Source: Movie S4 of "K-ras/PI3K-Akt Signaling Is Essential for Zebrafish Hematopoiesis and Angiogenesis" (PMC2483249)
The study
The authors inject zebrafish embryos at the 1- to 4-cell stage with an antisense morpholino that blocks translation of the small GTPase K-ras, and examine blood and blood vessel formation in the living embryos.

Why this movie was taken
It is one of a set of live recordings comparing wild-type and k-ras morpholino-injected embryos at the heart, the trunk vessels and the tail vessels. This one shows the region of the dorsal aorta and posterior cardinal vein in a k-ras morpholino-injected embryo at 2 days post fertilization; Movie S3 is the wild-type counterpart. Which of the two k-ras morpholinos was used is not stated. It is a single panel that looks like plain transmitted light, with no fluorescent marker mentioned. The frames carry no labels, arrows, clock or scale bar, and frame interval, magnification and embryo orientation are not given. A fine grid pattern covers the image. About half of the 549 frames are repeats.

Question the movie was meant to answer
What does blood circulation look like in the dorsal aorta and posterior cardinal vein of this embryo?

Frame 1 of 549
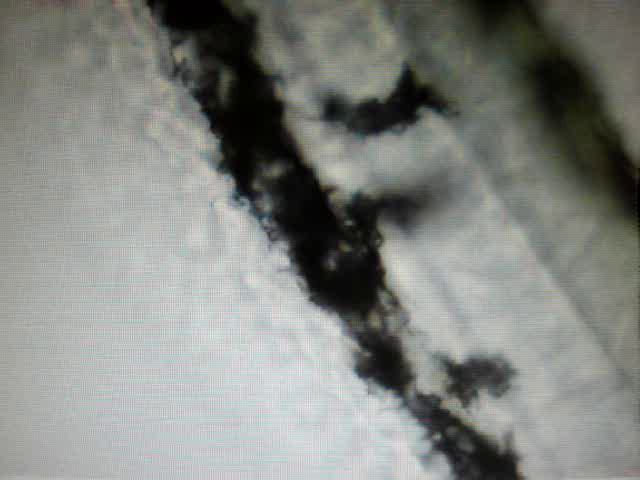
The system is the trunk circulation of a 2-day-old zebrafish embryo. Normally, the heart drives blood tailward through the dorsal aorta, just beneath the notochord, and blood returns through the posterior cardinal vein below it. By this age in wild-type embryos, primitive red cells fill both vessels, pulsing in the artery and running more steadily in the vein. Endothelial cells must form open, connected tubes, blood progenitors must supply red cells, and the heart must pump. K-ras is a membrane-bound switch that, in other systems, relays growth-factor receptor signals to the MAPK and PI3K pathways, so blocking its translation tests whether blood or vessel formation needs it.

Here melanophores packed with melanin form a dense stripe along the ventral trunk, with others scattered on the flank, so pigment cells have differentiated. The broad pale band beside the stripe is the notochord: its dorsal edge is the straight boundary far from the stripe, and a fainter line near the stripe marks its ventral edge. The aorta should run in the narrow pale strip between that line and the melanophores. A few small dark rounded bodies sit in this strip and are candidate red cells, well separated rather than packed. The vein should lie under or beyond the stripe, mostly hidden. A single frame cannot show flow.

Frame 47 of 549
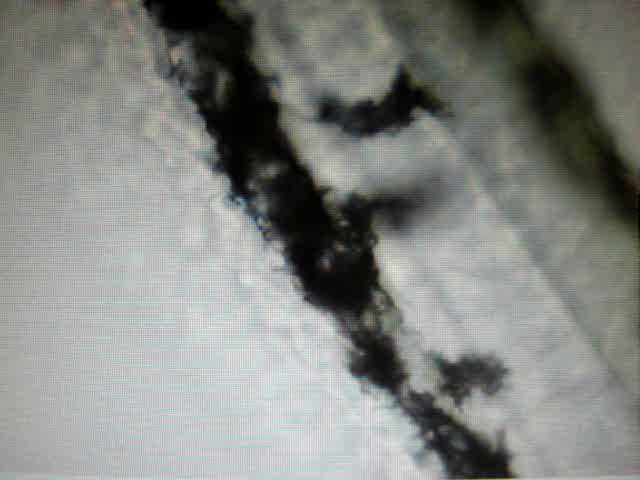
Blood cells are passing through the dorsal aorta, but only a few at a time. In the strip just beneath the notochord, small dark rounded cells appear at new places from one moment to the next, none to five of them along the visible stretch, with long cell-free spaces between. They are faint and are easily lost in the slight drift of the whole trunk, which melanophores and notochord share.

The cells are probably red cells: they are dark in transmitted light, about a sixth of the notochord's width, and confined to a narrow track. Around frames 40–44 those in the aorta are drawn out along the vessel, as if caught moving fast, whereas at other moments they are compact.

Cells also cross the notochord in a side branch, an intersegmental vessel; twice (by frames 7–11 and 31–35) a cell high in the branch is followed by one near its base, so this branch probably drains ventrally, as an intersegmental vein. The aorta and at least one branch are therefore open, and something is driving flow. What is unusual is how few cells are carried: in the companion wild-type recording the aorta is a continuous stream in which single cells cannot be picked out.

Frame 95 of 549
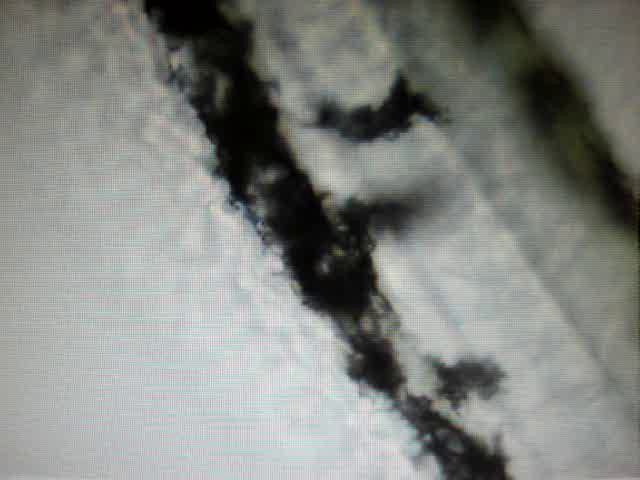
Sparse blood cells continue to travel through the aorta, in uneven batches. Up to six lie along the visible stretch at once, yet around frames 64–71 and again near 88–91 the vessel carries none that I can detect. Such gaps would be hard to produce in a vessel filled with cells, and they mean that blood here is mostly plasma with occasional red cells.

Cells also pass at the far, ventral side of the melanophore stripe. Between frames 50 and 71 a single cell there takes up a series of new positions, each only a short step from the last. This second track is probably the posterior cardinal vein, visible only where melanin leaves it uncovered. Its cell moves more slowly than those in the aorta, as expected in a vein, although its direction is not clear from so few cells.

The intersegmental branch carries another cell down toward its base (frames 46–53). Circulation is thus complete enough to supply the aorta, a branch and the probable vein, so a total block to flow is unlikely.

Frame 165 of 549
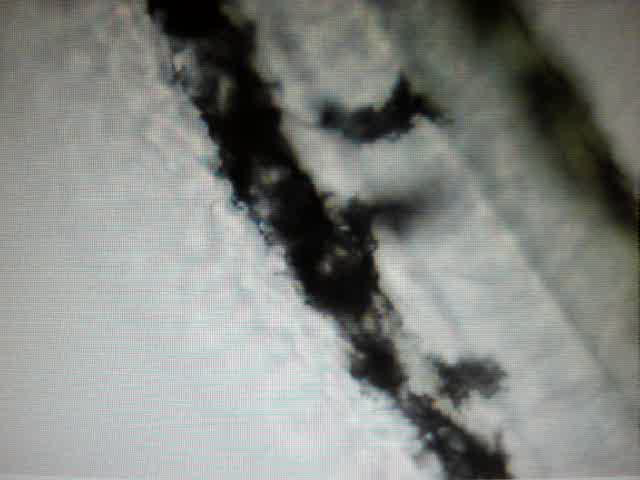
Blood cells pass along the aorta throughout this interval, one to six visible at a time. Most are single and separated, and some run as close pairs or short files, so batches of cells are being delivered with plasma between them.

The ventral track also carries cells where pigment allows a view: one near frames 97–100, two at 125–128 and another at 143–146. The clear gaps in the melanophore stripe act as small windows onto this probable vein, and brief darkening in and beside them accompanies passing cells.

The trunk tissue keeps its outlines, with no obvious breakdown. Zebrafish embryos can survive several days without circulation [PMC7554775], so healthy-looking tissue does not depend on the number of red cells seen here. What the aorta does show is that vessels are open and blood is being driven through them, which makes a short supply of circulating red cells the more likely fault than a stopped heart or closed tubes.

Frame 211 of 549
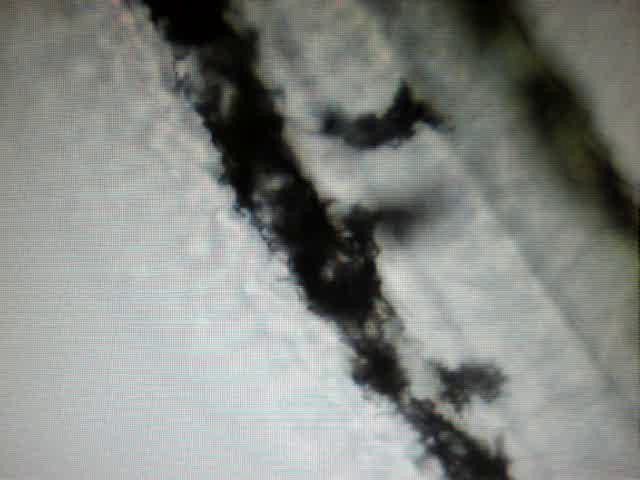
The probable vein becomes easier to see, because several cells pass its exposed stretch together. Around frames 176–179 a short file of about five cells lies at the ventral margin of the stripe, and single cells or small clumps follow until about frame 197. The aorta meanwhile carries no more than four at a time.

Uneven delivery is expected when cells are few: a file of cells that happened to be close together stays recognisable, whereas in a full vessel it would be lost in the crowd.

In the intersegmental branch a cell high on the flank near frames 190–194 is followed by one near its base at 196–197, again movement toward the ventral side. Slight focus changes alter the sharpness of the melanophores, but they affect melanin and surrounding tissue together, while the cells change place relative to both. Flow through artery and vein is therefore real and thinly populated, with no sign of local stagnation.

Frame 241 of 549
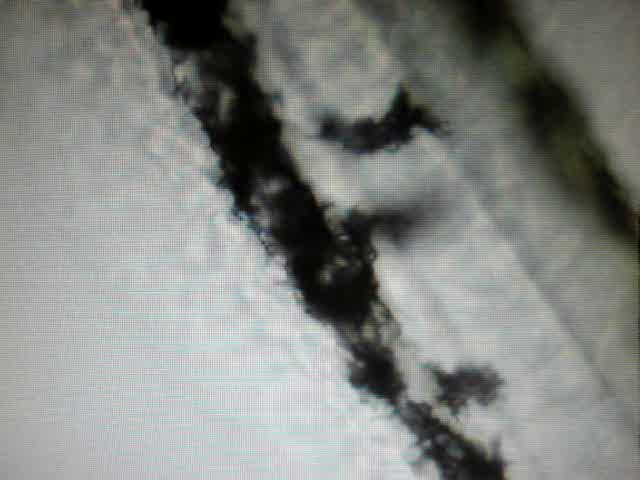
Blood cells keep passing through the aorta, about one to four at a time, and their arrangement is replaced rather than repeated. They move against the fixed melanophores and notochord edge, which shift only together, so this is flow and not drift.

Cells do not rock to and fro in place, as stalled cells would under a feeble beat. Many seem to advance by roughly half a notochord width between successive distinct images, toward the end of the trunk where the notochord is slightly narrower, probably the tail. That is the direction expected in the aorta, although fast cells could jump farther than this and be mismatched.

One cell lies in the intersegmental branch, and cells appear at the probable vein near frames 214–221. The heart is evidently pumping well enough to move the blood there is. The shortage of red cells, rather than an absence of flow, remains the feature that sets this trunk apart from the companion wild type.

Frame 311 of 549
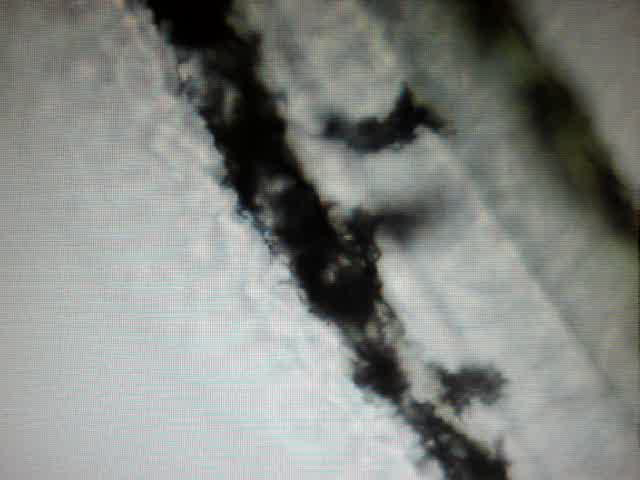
Blood now visibly travels in both directions between the ventral vessels and the back. In one intersegmental vessel, cells descend toward the ventral side (frames 242–250, 265–272 and 295–302). In the neighbouring one, a cell climbs dorsally between frames 271–272 and 274–278. The second is behaving as an intersegmental artery fed by the aorta and the first as an intersegmental vein.

In other zebrafish work, all these vessels first sprout from the aorta, and from about 30–32 hours new sprouts from the cardinal vein convert some of them into veins [PMC6737902]. The opposite flows suggest that this remodelling has taken place here despite the morpholino, and that the vessels are linked across the back.

The aorta carries one to five cells at a time. Around frames 247–250 and 295–296 those in it are drawn out along the vessel together, then compact again in other images, as if their speed rises and falls together. That is what a beating heart would produce in an artery. The pattern argues for open, connected vessels with few red cells in them.

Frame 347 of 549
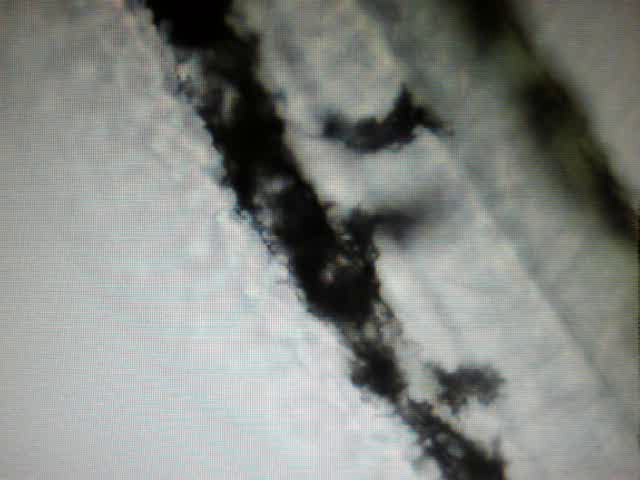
Blood cells are fewer in the aorta here, none to three at a time, with a moment near frames 326–329 when I detect none. Because cells return immediately afterwards, this is a gap in the supply and not a stop in flow.

The intersegmental artery carries another cell dorsally between frames 317–320 and 322–325, and the neighbouring intersegmental vein has cells again by frame 347. Repeating the same directions makes it less likely that the earlier movements were chance pairings of different cells.

The ventral margin of the stripe, away from the notochord, also carries cells near frames 322–329 and 335–338, which supports placing the cardinal vein there. The tissue and melanophores shift only slightly and together. The system is delivering blood to the flank and collecting it again, but with so few cells that each can be followed singly.

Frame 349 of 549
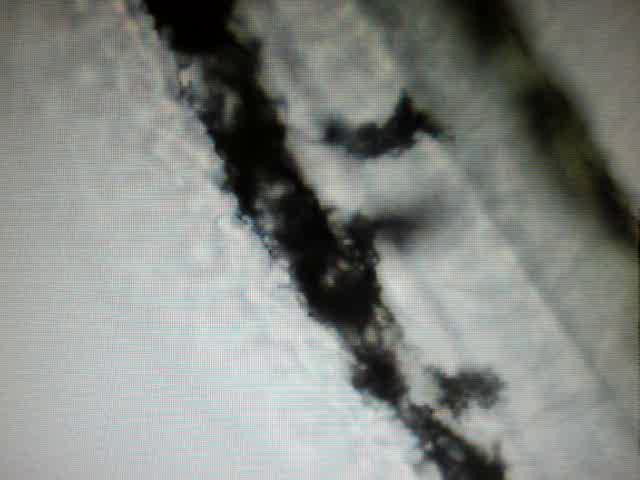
Even this very short step shows blood moving. At its start two cells lie in the intersegmental vein on the flank, one high and one partway down; at its end a cell lies close to the base. The cell in the aorta is likewise replaced at a different place. Melanophores and notochord edge shift only slightly and together, so these changes belong to the blood.

The distance covered suggests that cells cross most of the notochord's height between two successive distinct images, which explains why they are hard to follow by eye: each appears briefly and is then somewhere else. The true frame interval is unknown, so this cannot be turned into a speed.

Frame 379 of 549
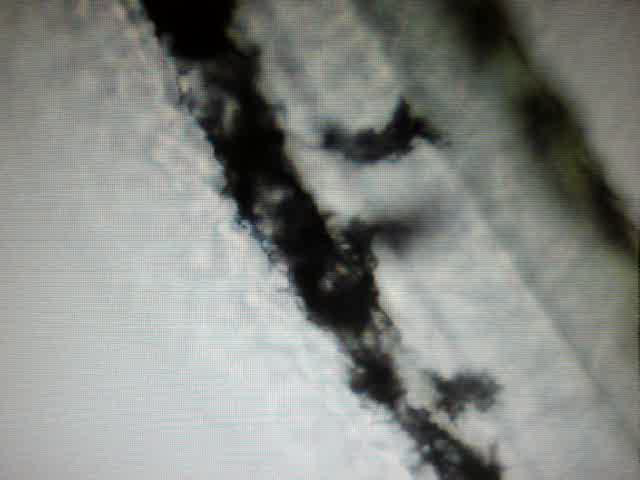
Blood cells continue through the aorta, none to four at a time, and cells also cross the flank in the intersegmental vein. One lies near its base at about frames 349–353 and another near frames 364–368, so this thin vessel is open and intermittently perfused.

Intermittent passage is common in such vessels even in wild-type embryos, because a narrow branch takes only a share of the cells passing its mouth. With few red cells in the aorta, long empty periods are expected and need not mean that the branch is closed.

The probable cardinal vein carries cells at its exposed margin near frames 355–362 and 373–377. Artery, branch and vein thus all remain in use, and the low number of cells in each fits a shortage in the blood as a whole better than a fault in any one vessel.

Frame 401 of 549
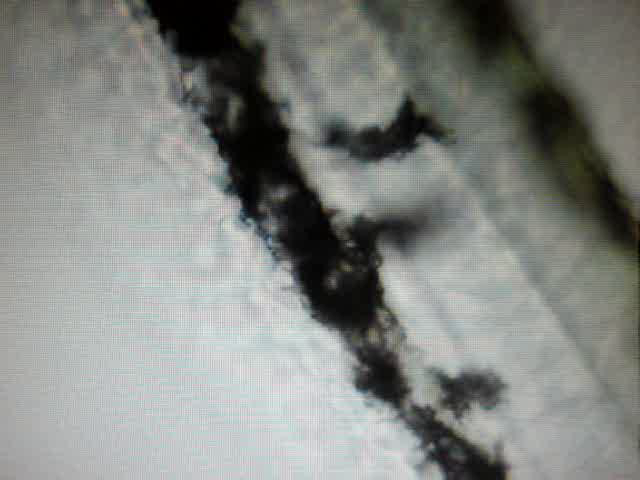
Blood cells pass through the aorta one to three at a time, with none seen in the intersegmental vessels during this short interval. A few cells appear at the probable vein, near frames 383–391.

The absence from the branches does not show that they have closed: they carry cells only now and then, and the aorta is supplying few. Plasma may still be flowing through them, since plasma without cells is invisible in transmitted light.

The stripe, side melanophores and notochord edge end slightly displaced together, which is movement of the whole view. The evidence for a working heart comes instead from blood cells changing place within the aorta relative to those structures.

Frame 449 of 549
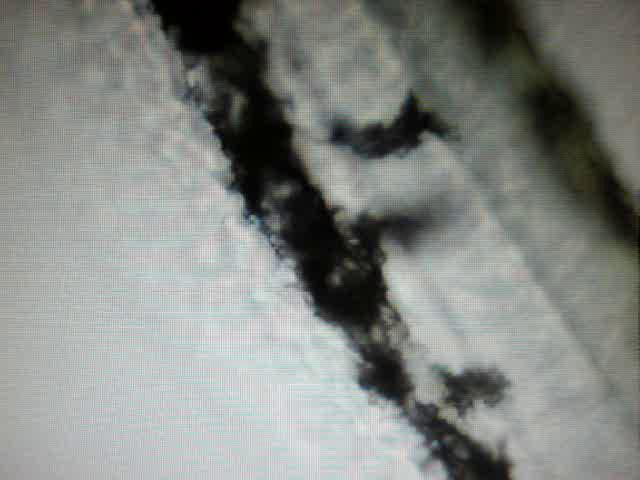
Blood cells still enter and leave this stretch of aorta, one to four at a time. They do not collect anywhere along it, so there is no sign of a local block fed by the heart: cells that enter the visible stretch pass on.

A cell appears in the intersegmental vein near frames 421–424, and cells pass the exposed margin of the probable cardinal vein near frames 410–413, 425–428, 436–437 and 443–446. Continued appearance at the venous side suggests that what the artery delivers is being returned, although artery and vein numbers cannot be compared because melanin hides most of the vein.

Cells could still be held up or lost elsewhere in the body, outside this view. Within the trunk, the limiting factor is how many red cells arrive.

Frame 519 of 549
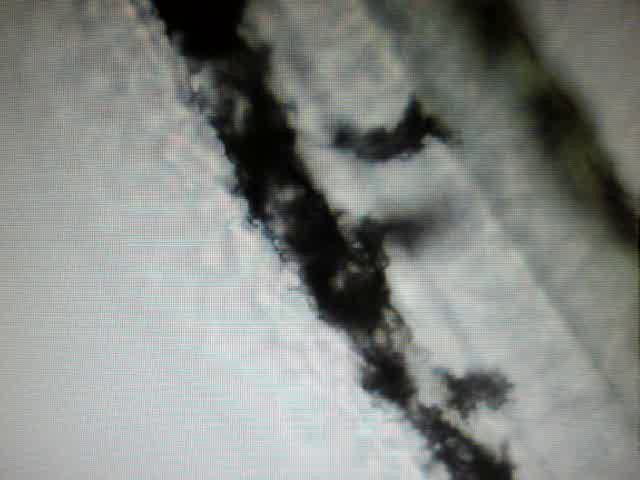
Blood cells travel through all the visible vessels in this interval. The aorta holds one to four at a time; a cell descends the intersegmental vein between frames 490–494 and 496–499; one lies in the intersegmental artery near 476–479; and the probable cardinal vein shows cells repeatedly.

The pigment bears on whether the whole embryo is simply delayed. In wild-type zebrafish, circulation starts at about one day, around when melanin first appears, and well before melanophores form a dense stripe like this one. Here circulation has also started, and intersegmental flow runs in both directions, a feature of embryos past the first day. General delay therefore seems an unlikely sole cause of the low cell number. A selective effect on making, keeping alive or releasing primitive red cells fits better, although one injected embryo cannot exclude morpholino side effects.

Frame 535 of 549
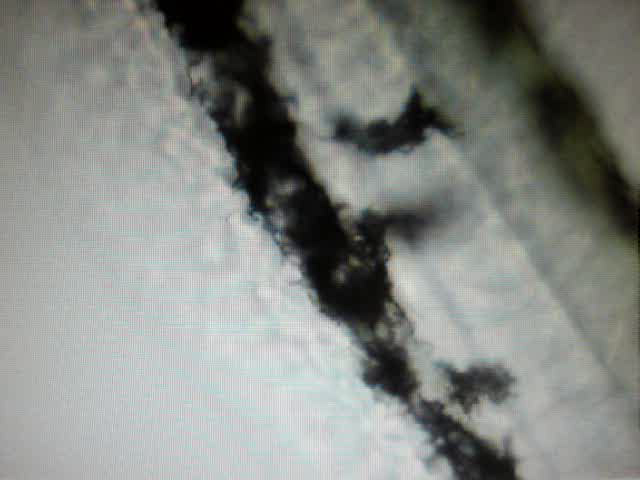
Very few blood cells occupy the aorta in this short interval, only one or two at a time. Cells appear at the exposed part of the probable vein near frames 529–536, and none is seen in the intersegmental vessels.

The thin-rimmed rounded profiles in the stripe gap and along its margin hold their arrangement, and their dark rims run into the neighbouring melanin. They are probably unpigmented cells or spaces framed by melanophore processes; the moving blood cells are separate bodies and lie in their own tracks.

A low red-cell number could arise if K-ras is needed in blood progenitors, or indirectly through endothelium or the heart. Ras relays VEGF receptor and blood growth-factor signals in other systems, so both routes are plausible. Blood-cell and endothelial markers would be needed to choose.

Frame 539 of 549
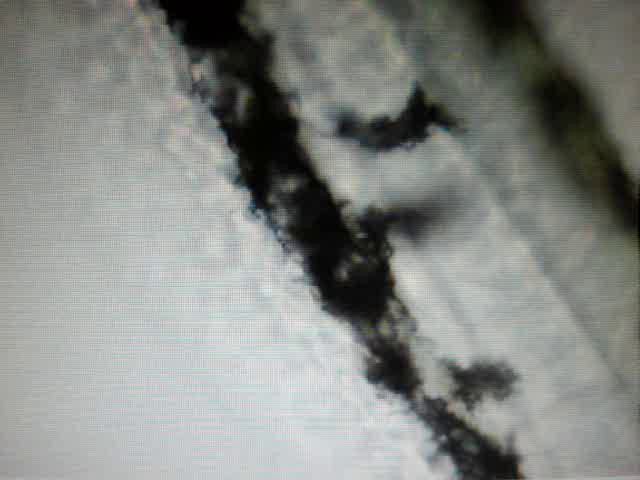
Blood cells change place over this brief step. A cell midway along the aorta gives way to two at other positions, and a cell appears low in the intersegmental vein, while stripe, melanophores and notochord edge shift together. Sparse flow therefore continues.

The organized trunk alongside thin blood does not mean that only blood needs K-ras. A translation-blocking morpholino stops new protein being made from maternal and embryonic mRNA but cannot remove protein already in the egg, so leftover K-ras, or related Ras proteins, could probably support other tissues, including the vessels that are carrying this flow.

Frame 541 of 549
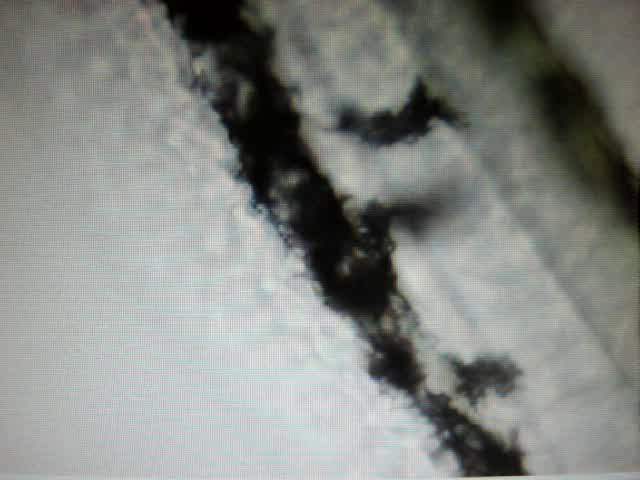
Blood cells keep their places over this brief step, but this says nothing about flow. The whole view jumps, and a straight border enters below the trunk; together with the fine grid this suggests a camera moving while filming a monitor. These frames appear to show the same displayed image twice, so the cells in the aorta and intersegmental vein have had no chance to move.

New images otherwise arrive only every four or five frames. That makes fast cells seem to jump instead of glide, and refilming softens faint cells, so some are probably missed. The jump of the trunk is not the embryo's and does not bear on its heartbeat.

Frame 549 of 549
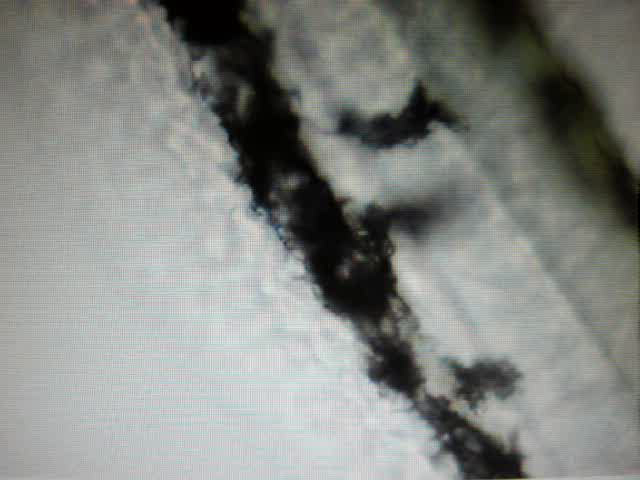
The recording ends with two or three red cells still visible in the aorta and others at the probable vein, in new places relative to the fixed melanophores and notochord. This k-ras morpholino embryo has a working trunk circulation that carries few blood cells.

Across the movie, the aorta shows about three cells at a time, with occasional empty moments. Aortic cells lengthen into streaks and become compact again about every 16 frames, which indicates pulsatile flow; a heart in the companion k-ras morpholino recording beats about every 17 frames. The heart is therefore pumping, and aorta, intersegmental vessels and probable cardinal vein are open. Of pumping, vessel and red-cell failure, a shortage of circulating red cells is the best supported. The wild-type companion, filmed the same way, shows continuous streams in both vessels.

Whether the cells were never made, died, or lodged elsewhere is not shown. Linking the defect to K-ras would need rescue with k-ras mRNA the morpholino cannot bind.

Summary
In a 2-day-old wild-type zebrafish, the heart drives red cells tailward through the dorsal aorta, and the posterior cardinal vein returns them below. This needs a pumping heart, open and connected endothelial tubes, and enough red cells. In this k-ras morpholino embryo blood does circulate, but it carries few cells. Small dark cells, probably red cells, pass singly or in short files through the aorta, in the narrow strip between notochord and melanophore stripe, from frame 1 to frame 549. About three are visible at a time, with empty moments such as frames 64–71, 88–91 and 326–329. Cells also cross the flank in two intersegmental vessels, descending in one (for example frames 265–272) and climbing in the other (frames 271–278 and 317–325). Others pass at the ventral margin of the stripe, probably in the cardinal vein, including a file of about five near frames 176–179. Aortic cells lengthen into streaks and become compact again about every 16 frames, so the flow pulses. The frame interval is unknown, so real speeds cannot be given. The shared shifts of stripe and notochord are movement of the view, at least partly of a camera filming a monitor.

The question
The movie answers it: circulation is present in the aorta and probably in the cardinal vein, with very few blood cells. The aortic result is clear, because cells repeatedly change place along one narrow track while nothing comparable happens in the tissue beside it. The venous result is less sure, since melanin hides most of the vein and its flow direction could not be resolved. In the wild-type companion, filmed in the same way, both vessels are continuous streams. A new image appears only every four or five frames and refilming softens faint cells, so the count is a minimum. Pulsatile flow and open vessels make a shortage of circulating red cells the likeliest fault. The movie does not show whether the cells were never made, died or are held elsewhere, or that K-ras loss specifically caused the shortage.

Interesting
1. Neighbouring intersegmental vessels carry cells in opposite directions. In other zebrafish work, these vessels all sprout from the aorta and some are later converted into veins by sprouts from the cardinal vein, from about 30–32 hours [PMC6737902]. This remodelling seems to have happened despite the morpholino and the thin blood. I am fairly sure of the directions, from several repeated passages in one vessel and two in the other. Labelled endothelium with injected fluorescent dextran would confirm the connections.

2. The aortic flow pulses about every 16 frames, close to the roughly 17-frame beat of the heart in the companion k-ras morpholino recording. A heart rate near normal with few red cells would point to blood formation or survival over pumping. The match is suggestive, because the embryos may differ and the movie timing is not given. Filming heart and aorta together at a known, faster rate, with labelled red cells, would test it.

3. Melanophores form a dense stripe, with others scattered on the flank. In other zebrafish work, melanophore migration and survival need the receptor Kit and its ligand [PMC1781495], and Kit can signal through Ras. These steps may tolerate reduced K-ras, through leftover protein or related Ras proteins. The pigment is certain; this interpretation is tentative. Melanophore counts against controls, with K-ras protein measured, would test it.

